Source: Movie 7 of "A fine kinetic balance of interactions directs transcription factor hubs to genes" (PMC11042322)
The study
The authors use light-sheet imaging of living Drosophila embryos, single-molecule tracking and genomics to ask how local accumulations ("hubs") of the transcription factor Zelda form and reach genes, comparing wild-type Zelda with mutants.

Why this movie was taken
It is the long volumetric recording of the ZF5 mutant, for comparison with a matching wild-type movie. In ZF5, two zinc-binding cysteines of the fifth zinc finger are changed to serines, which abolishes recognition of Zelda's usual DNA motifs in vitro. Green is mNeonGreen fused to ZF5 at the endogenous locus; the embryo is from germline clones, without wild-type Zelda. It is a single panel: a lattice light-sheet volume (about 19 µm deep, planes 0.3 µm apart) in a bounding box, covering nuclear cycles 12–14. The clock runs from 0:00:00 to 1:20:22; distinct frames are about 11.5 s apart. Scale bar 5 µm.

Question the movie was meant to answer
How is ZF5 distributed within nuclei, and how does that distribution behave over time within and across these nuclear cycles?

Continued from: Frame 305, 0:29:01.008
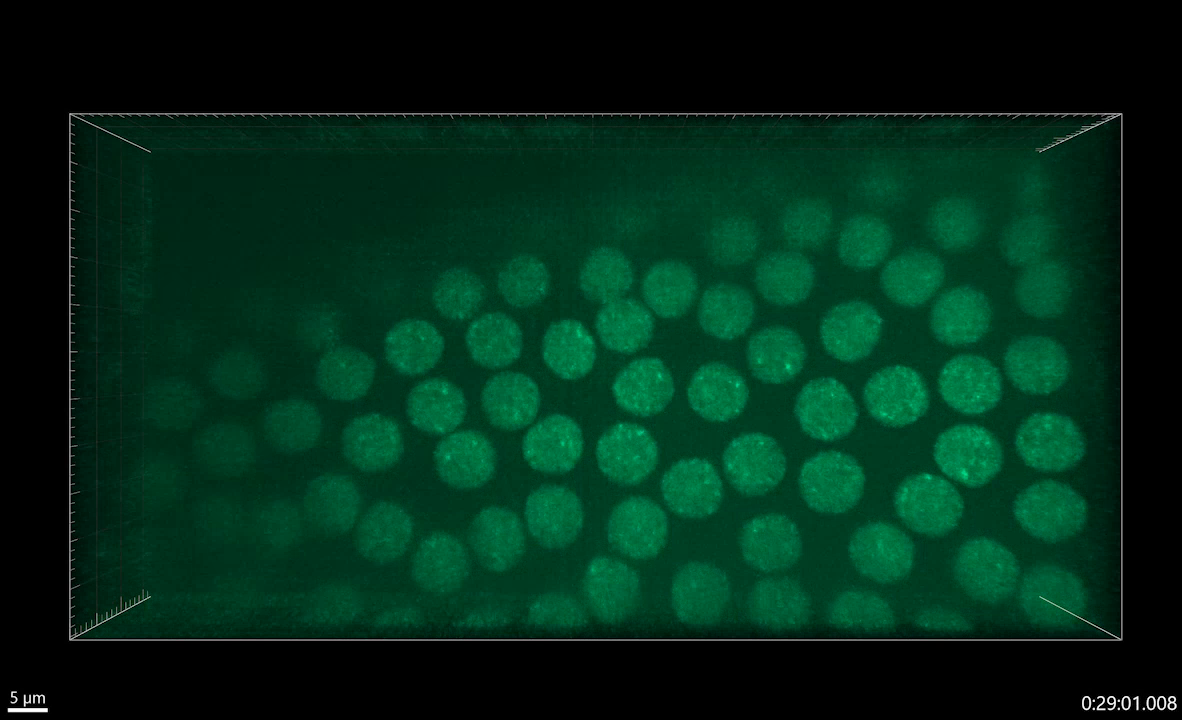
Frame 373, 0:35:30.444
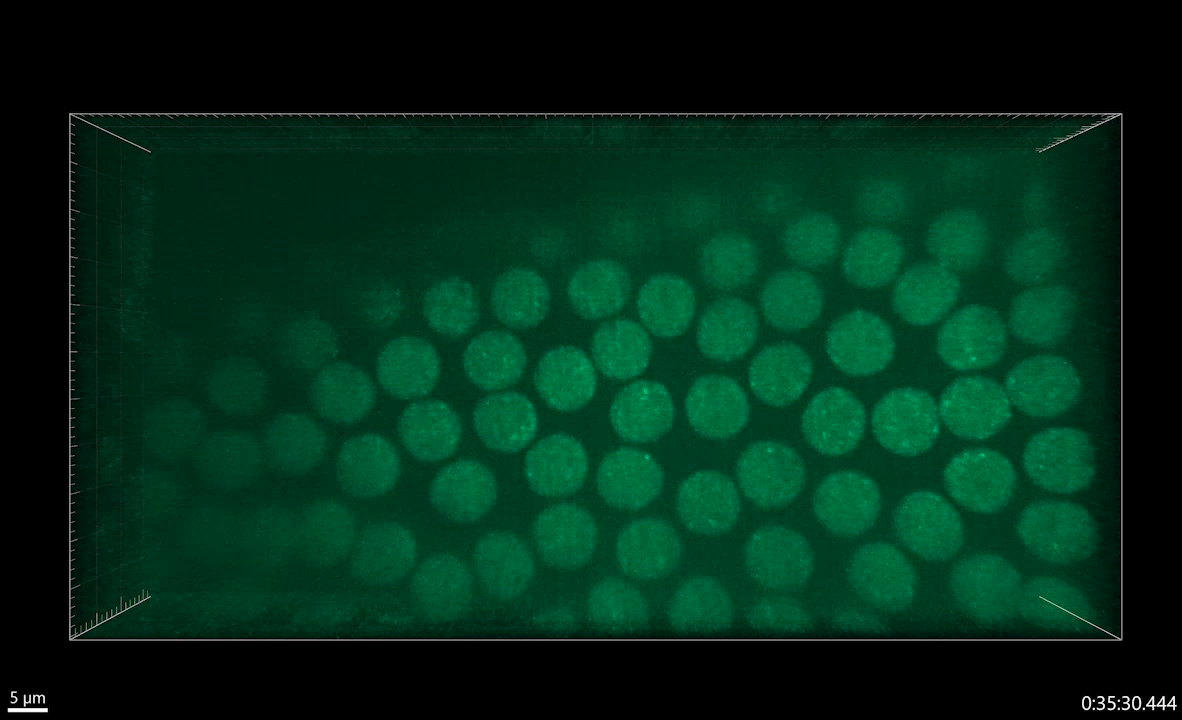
The nuclei are well into a longer interphase and keep their ZF5. They have now held it for more than 14 minutes since re-forming, well beyond the roughly 8-minute interphase before, as expected when cycle 13 lengthens on the way to the mid-blastula transition. Growth remains slow, from about 7.6 to 8.2 µm across. ZF5 dims slightly, which could reflect dilution, a falling protein supply or photobleaching.

Clustering weakens overall but fades site by site. In several nuclei a spot at one place keeps returning until about 0:32 to 0:33:30, so some preferred sites have been occupied on and off for seven minutes or more, and these then become faint. Scattered puncta persist elsewhere, but by 0:35:30 many nuclei look smoother. Preferred sites can therefore hold or regain ZF5 without normal motif recognition, perhaps through protein partners or residual chromatin binding, and this hold loosens as interphase goes on.

The sheet of nuclei shifts together by about 2–4 µm, and some neighbours come into contact, so spacing remains uneven.

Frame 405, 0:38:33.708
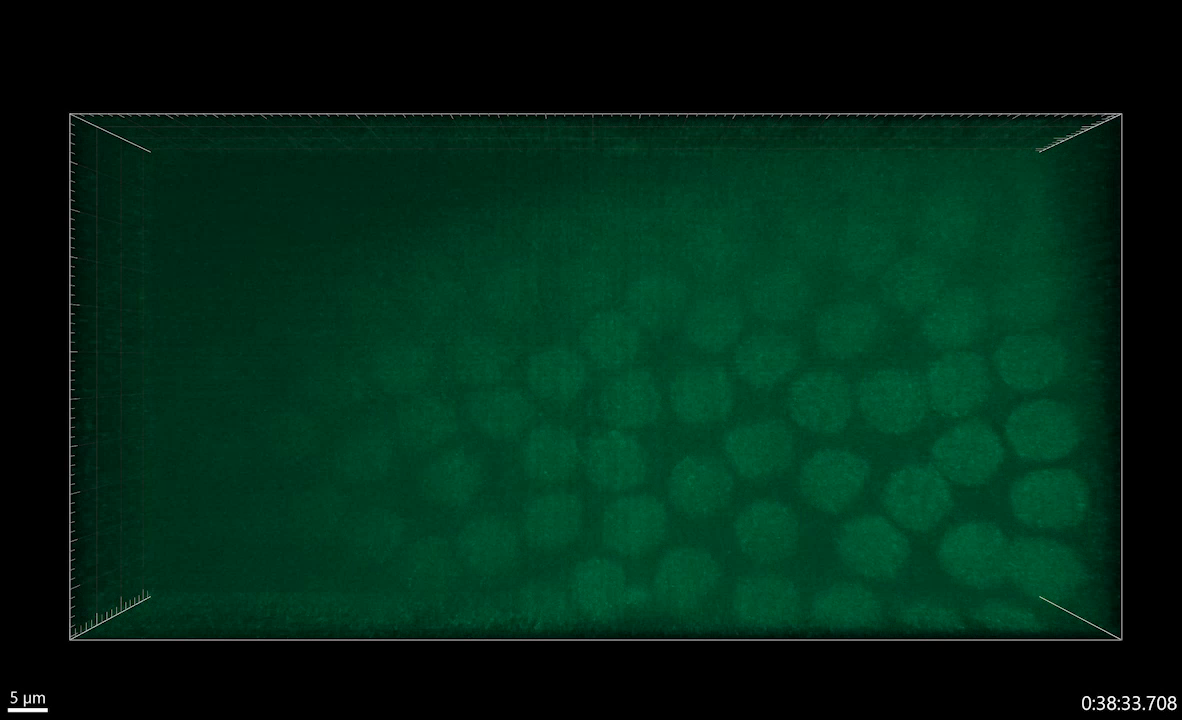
The nuclei are now releasing ZF5 as they enter another mitosis. They hold it until about 0:37:24, lose contrast by 0:38:10, and by 0:38:33 are faint, blurred discs in a brighter cytoplasm. That exchange points to leakage through a permeabilising nuclear envelope rather than bleaching. Nuclei at one end lose half their enrichment by about 0:37:59, those in mid-field by 0:38:22 and those opposite by 0:38:33, although they were similarly bright across much of the field before, so mitotic entry sweeps across the sheet as a wave. This ends an interphase of roughly 17 minutes, fitting cycle 13.

Puncta are still visible in several nuclei at 0:36:39, though sparser than earlier in this interphase. They thin from about 0:37:24 and are nearly gone by 0:38:10, while nuclei are still outlined. Smoothing and loss of nuclear contrast begin together, so accumulations disperse at the onset of leakage and before it is complete, perhaps as chromatin begins condensing or as the free ZF5 pool falls.

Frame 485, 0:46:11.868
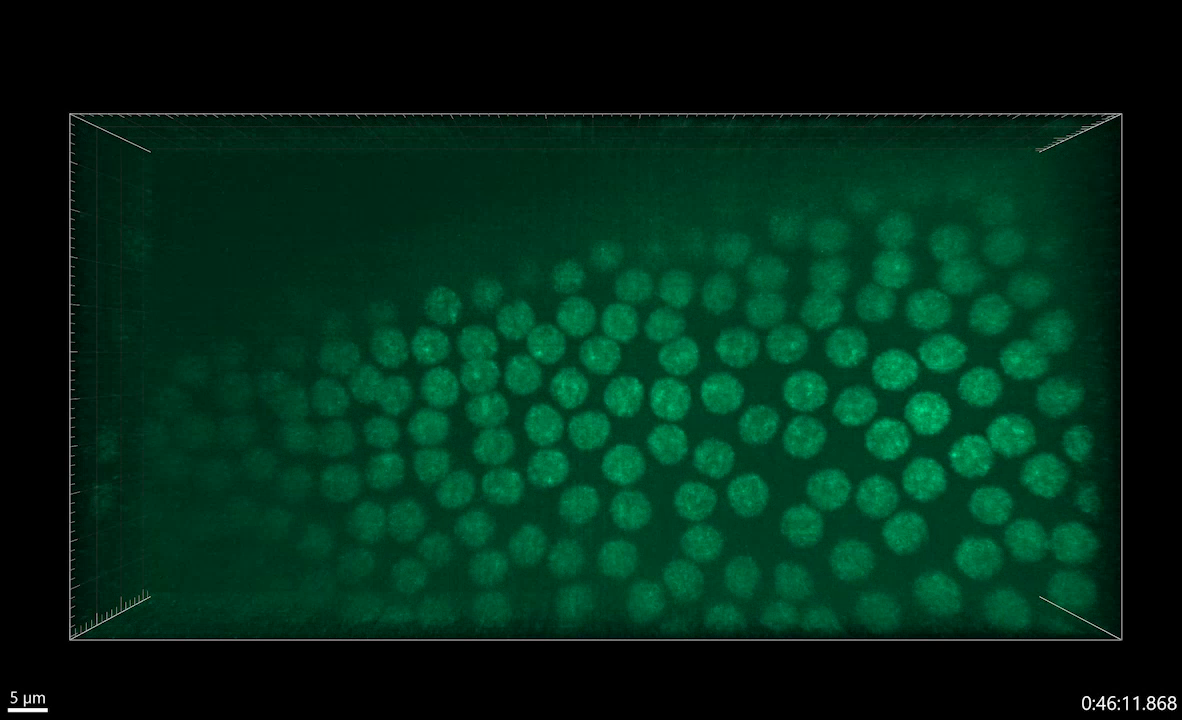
The nuclei have completed the division, presumably from cycle 13 to 14, and are refilling with ZF5. By 0:39:42 it is almost uniform throughout the shared cytoplasm, and no chromosome-shaped signal appears through 0:42:22. At 0:43:31 small nuclei reappear toward the end that lost ZF5 first, and those opposite follow about half a minute later. This order supports a mitotic wave, with each region rebuilding envelopes and resuming import on its own schedule.

By 0:45:03 roughly twice as many nuclei are sharply enriched. They grow from about 4.7 to 5.6 µm across by 0:46:11, about 1.7-fold in volume if near-spherical, without losing brightness, so total nuclear ZF5 is rising. Over the same two minutes the new nuclei stream toward the end that divided first, by about 2 µm there but 6–9 µm across the rest of the field, packing closer together. This matches the collective flow known to follow each syncytial mitosis (PMC8641897).

ZF5 is coarsely mottled at first, then puncta stand out in many nuclei over a substantial diffuse background. Early-interphase clustering thus returns without normal motif recognition, perhaps through protein partners or residual chromatin binding; uneven chromatin packing could contribute, and no spot has yet been present long enough to judge its lifetime.

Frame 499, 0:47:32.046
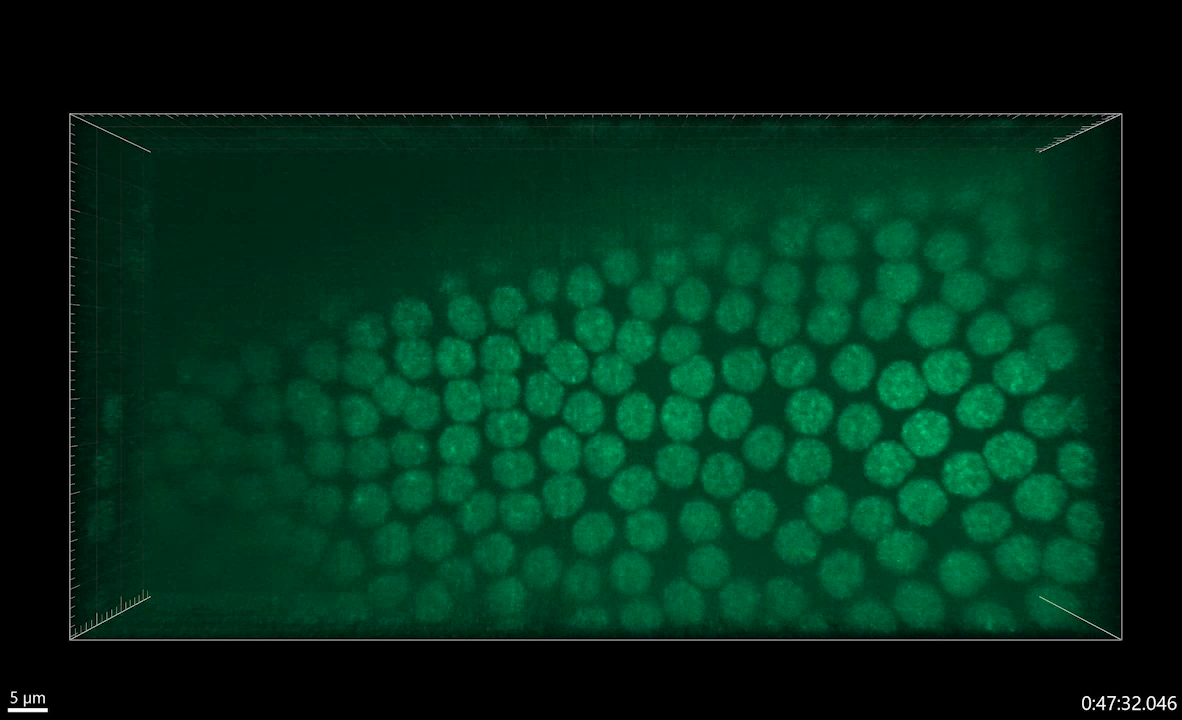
The newly formed cycle-14 nuclei keep expanding in early interphase, and ZF5 import roughly keeps pace. Nuclei grow from about 5.6 to 6.1 µm across, adding about 30% in volume if near-spherical, while their ZF5 brightness holds or dips only slightly. Total nuclear ZF5 is therefore probably still rising, but the steep refilling is over.

Within the nuclei, local accumulation is changeable. Puncta and coarser patches stand out in many nuclei until about 0:47:20, then look only slightly finer at 0:47:32. One nucleus shows an elongated bright patch at 0:46:57 that has gone by 0:47:20, while in about a third of the clearest nuclei a spot keeps returning to the same place for a minute or more. Brief and longer-lasting accumulations therefore coexist without normal motif recognition, although nuclear rotation or shifting chromatin could also rearrange the pattern.

The sheet slides sideways together by about 2–3 µm, and nuclei toward the dimmer end also move about 3 µm inward, resembling the cortical recoil after earlier divisions.

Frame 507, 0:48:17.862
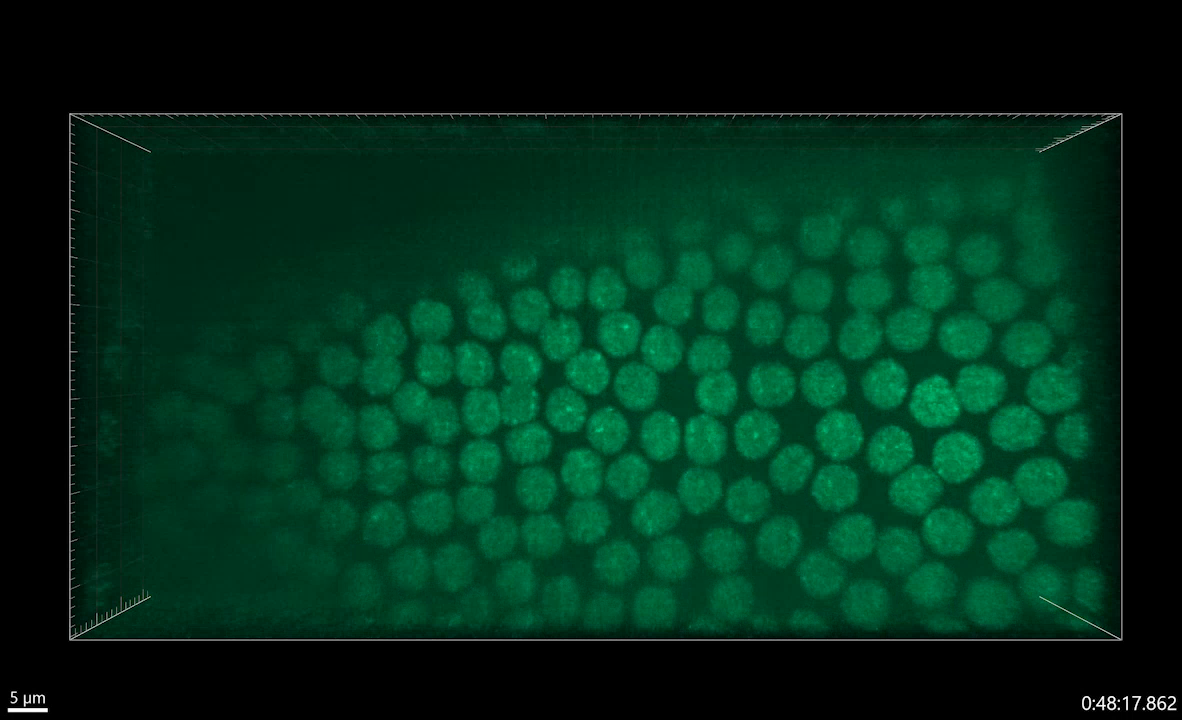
The early cycle-14 nuclei are still growing at an undiminished rate and hold their ZF5, while the cortex carries them apart. Nuclei widen by about a quarter of a micrometre in three quarters of a minute, for example from 6.1 to 6.4 µm, adding around 15% in volume if near-spherical. Brightness is almost steady and the cytoplasm dark, so import probably keeps up with the gain.

Clustering persists. Puncta and coarse mottling are distinct by 0:47:43, fainter in many nuclei at 0:47:54, and clear once more in several by 0:48:17, so the slightly finer look at 0:47:32 was not lasting dispersal. Because texture rises and falls across many nuclei together, part of this is probably changing image sharpness. Brief accumulations over a mostly diffuse pool remain plausible, but this interval is too short to judge how long sites last.

The sheet flows steadily toward its brighter end, about 5 µm there but nearer 3 µm toward the dimmer end. This unequal movement spreads the nuclei, consistent with the cortical relaxation seen after earlier divisions.

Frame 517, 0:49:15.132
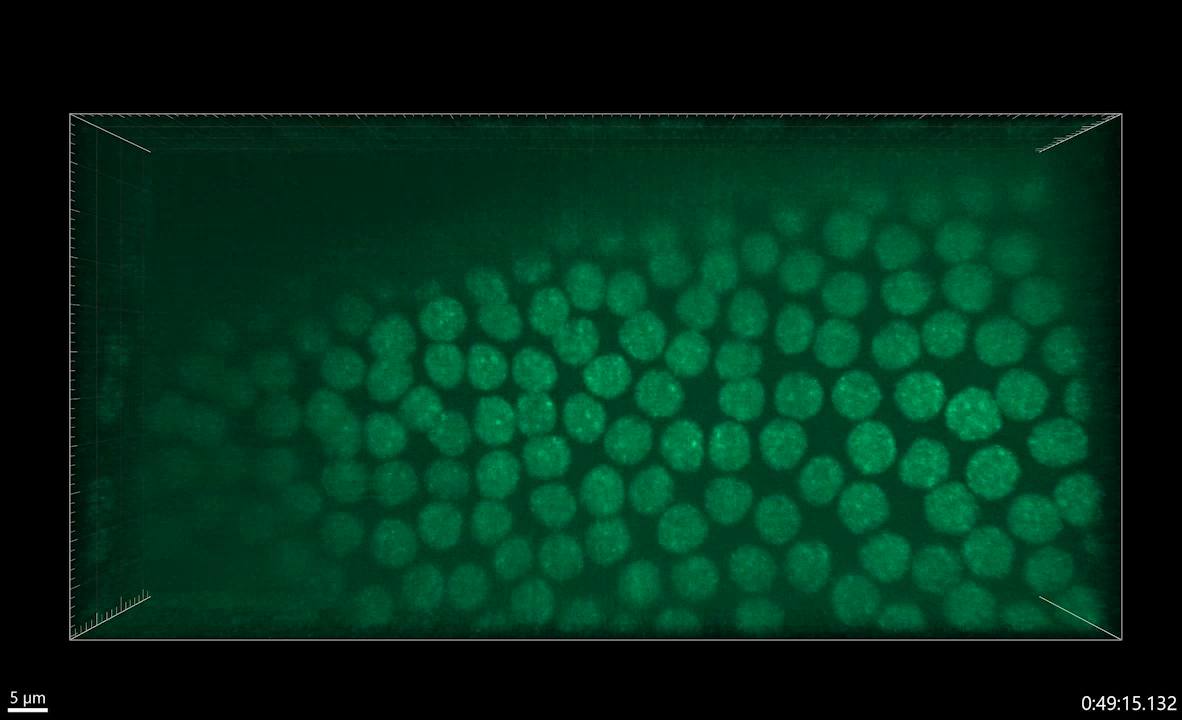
The cycle-14 nuclei are still growing and retaining ZF5, now a little more slowly. Followed nuclei typically widen by about a quarter of a micrometre in about a minute, adding around 14% in volume if near-spherical. Their brightness holds and the cytoplasm stays dark, so import probably continues in step with growth.

ZF5 remains mostly diffuse and finely mottled, with small puncta in many nuclei. The brightest nucleus shows a central spot at 0:48:52 that is indistinct 23 seconds earlier and 11 seconds later, while puncta remain visible in neighbours. That favours brief local clustering in this nucleus over a sharpness change alone, although movement of the spot or noise could contribute. In a few other nuclei a spot keeps returning to one place throughout the minute. No puncta build into larger bodies.

The cortex keeps stretching: nuclei move about 5 µm toward the brighter end there, 3 µm mid-field and 1–2 µm or less toward the dimmer end, continuing the post-division spreading.

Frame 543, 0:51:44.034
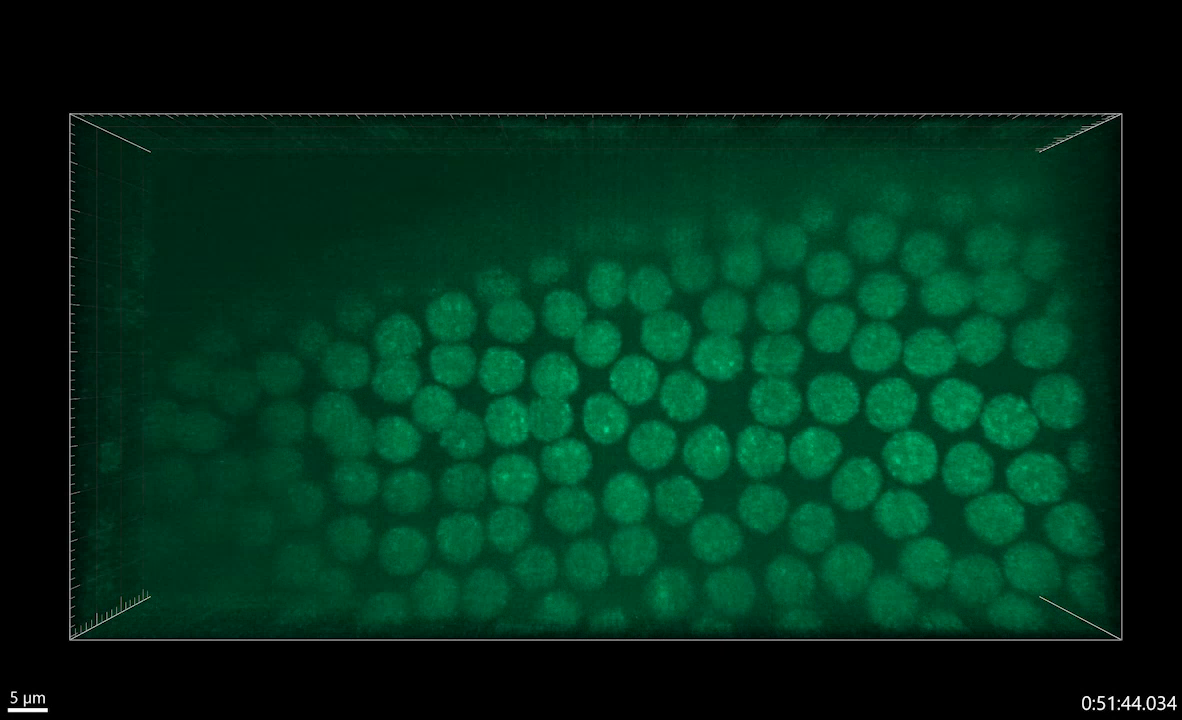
The early cycle-14 nuclei are easing into slower growth while keeping their ZF5. Several followed nuclei widen by only about 0.3–0.5 µm in two and a half minutes, and the largest barely change at around 7 µm. Their signal holds or dips slightly against a dark cytoplasm, so import probably now only offsets this modest expansion.

ZF5 is still mostly diffuse, with local accumulations that keep rearranging. One nucleus shows a bright interior patch at 0:50:00, scattered spots at 0:50:23, rim spots at 0:50:46 and a few central spots from 0:51:21; there, no single spot is traceable, and it may dissolve and re-form or move as chromatin or the nucleus turns. In about a third of the clearest nuclei, however, a spot recurs at one place for a minute or more, in one throughout the interval. Clustering without normal motif recognition therefore ranges from fleeting to minutes-long. By 0:51:44 the texture is finer in many neighbours, though not enough to show dispersal.

The cortex keeps stretching but more slowly: nuclei shift nearly 5 µm near the brighter end, about 3.5 µm mid-field and 1 µm toward the dimmer end, suggesting the post-division relaxation is winding down.

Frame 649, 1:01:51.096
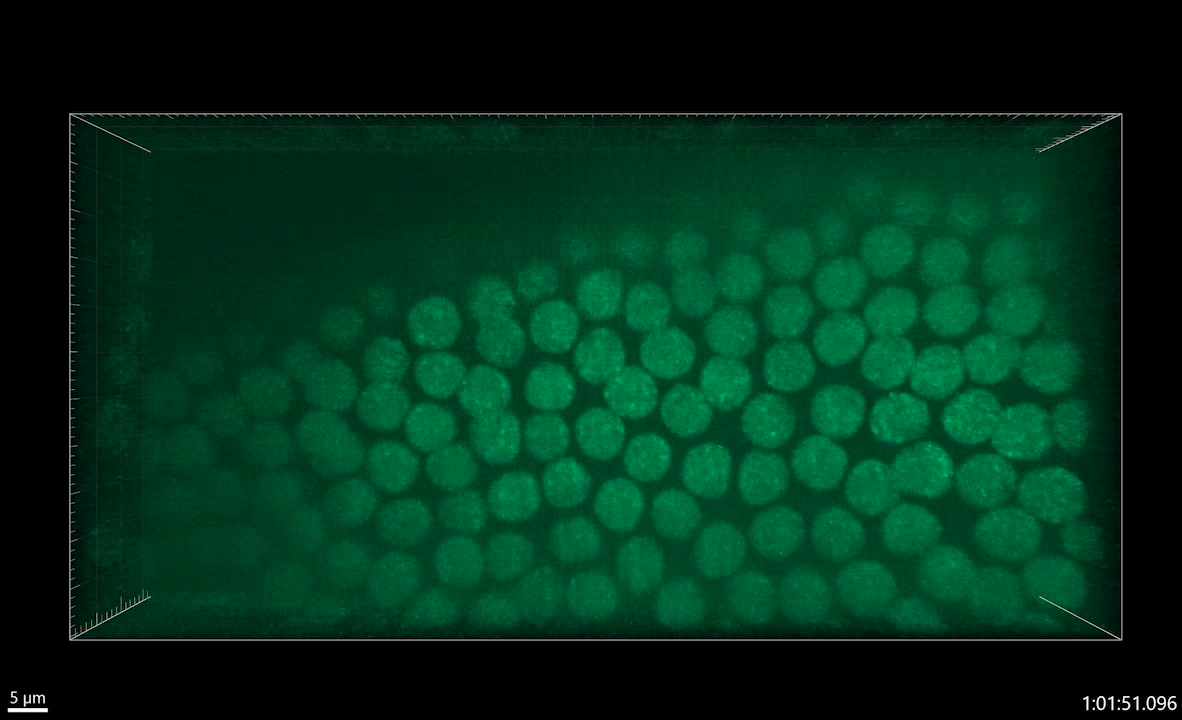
The cycle-14 nuclei have settled into prolonged interphase and still hold their ZF5. More than 18 minutes after re-forming they are enriched and sharply outlined, slightly beyond the previous interphase, with no synchronous leakage or other sign of mitosis. That supports this being cycle 14, when the synchronous divisions pause. Their width has nearly plateaued, mostly within half a micrometre of 7 µm; growth in depth, as nuclei normally elongate during cellularization, would be hard to see from this face-on view. ZF5 is only slightly dimmer, through dilution, falling supply or bleaching.

Puncta keep appearing over a mostly diffuse pool, so the finer texture at 0:51:44 was not lasting dispersal. In more than half of the clearest nuclei some site stays or returns for a minute or more, and in three near 0:56 to 1:02 for about four minutes, one of them along an edge; another nucleus gains a bright elongated patch at 1:00:08 that is indistinct in the images before and after. Without normal motif recognition, clustering therefore persists at some sites and flickers at others, but does not grow into larger bodies.

Cortical stretching fades out by about 0:57, followed by a slight drift back, and some nuclei now touch or overlap in view.

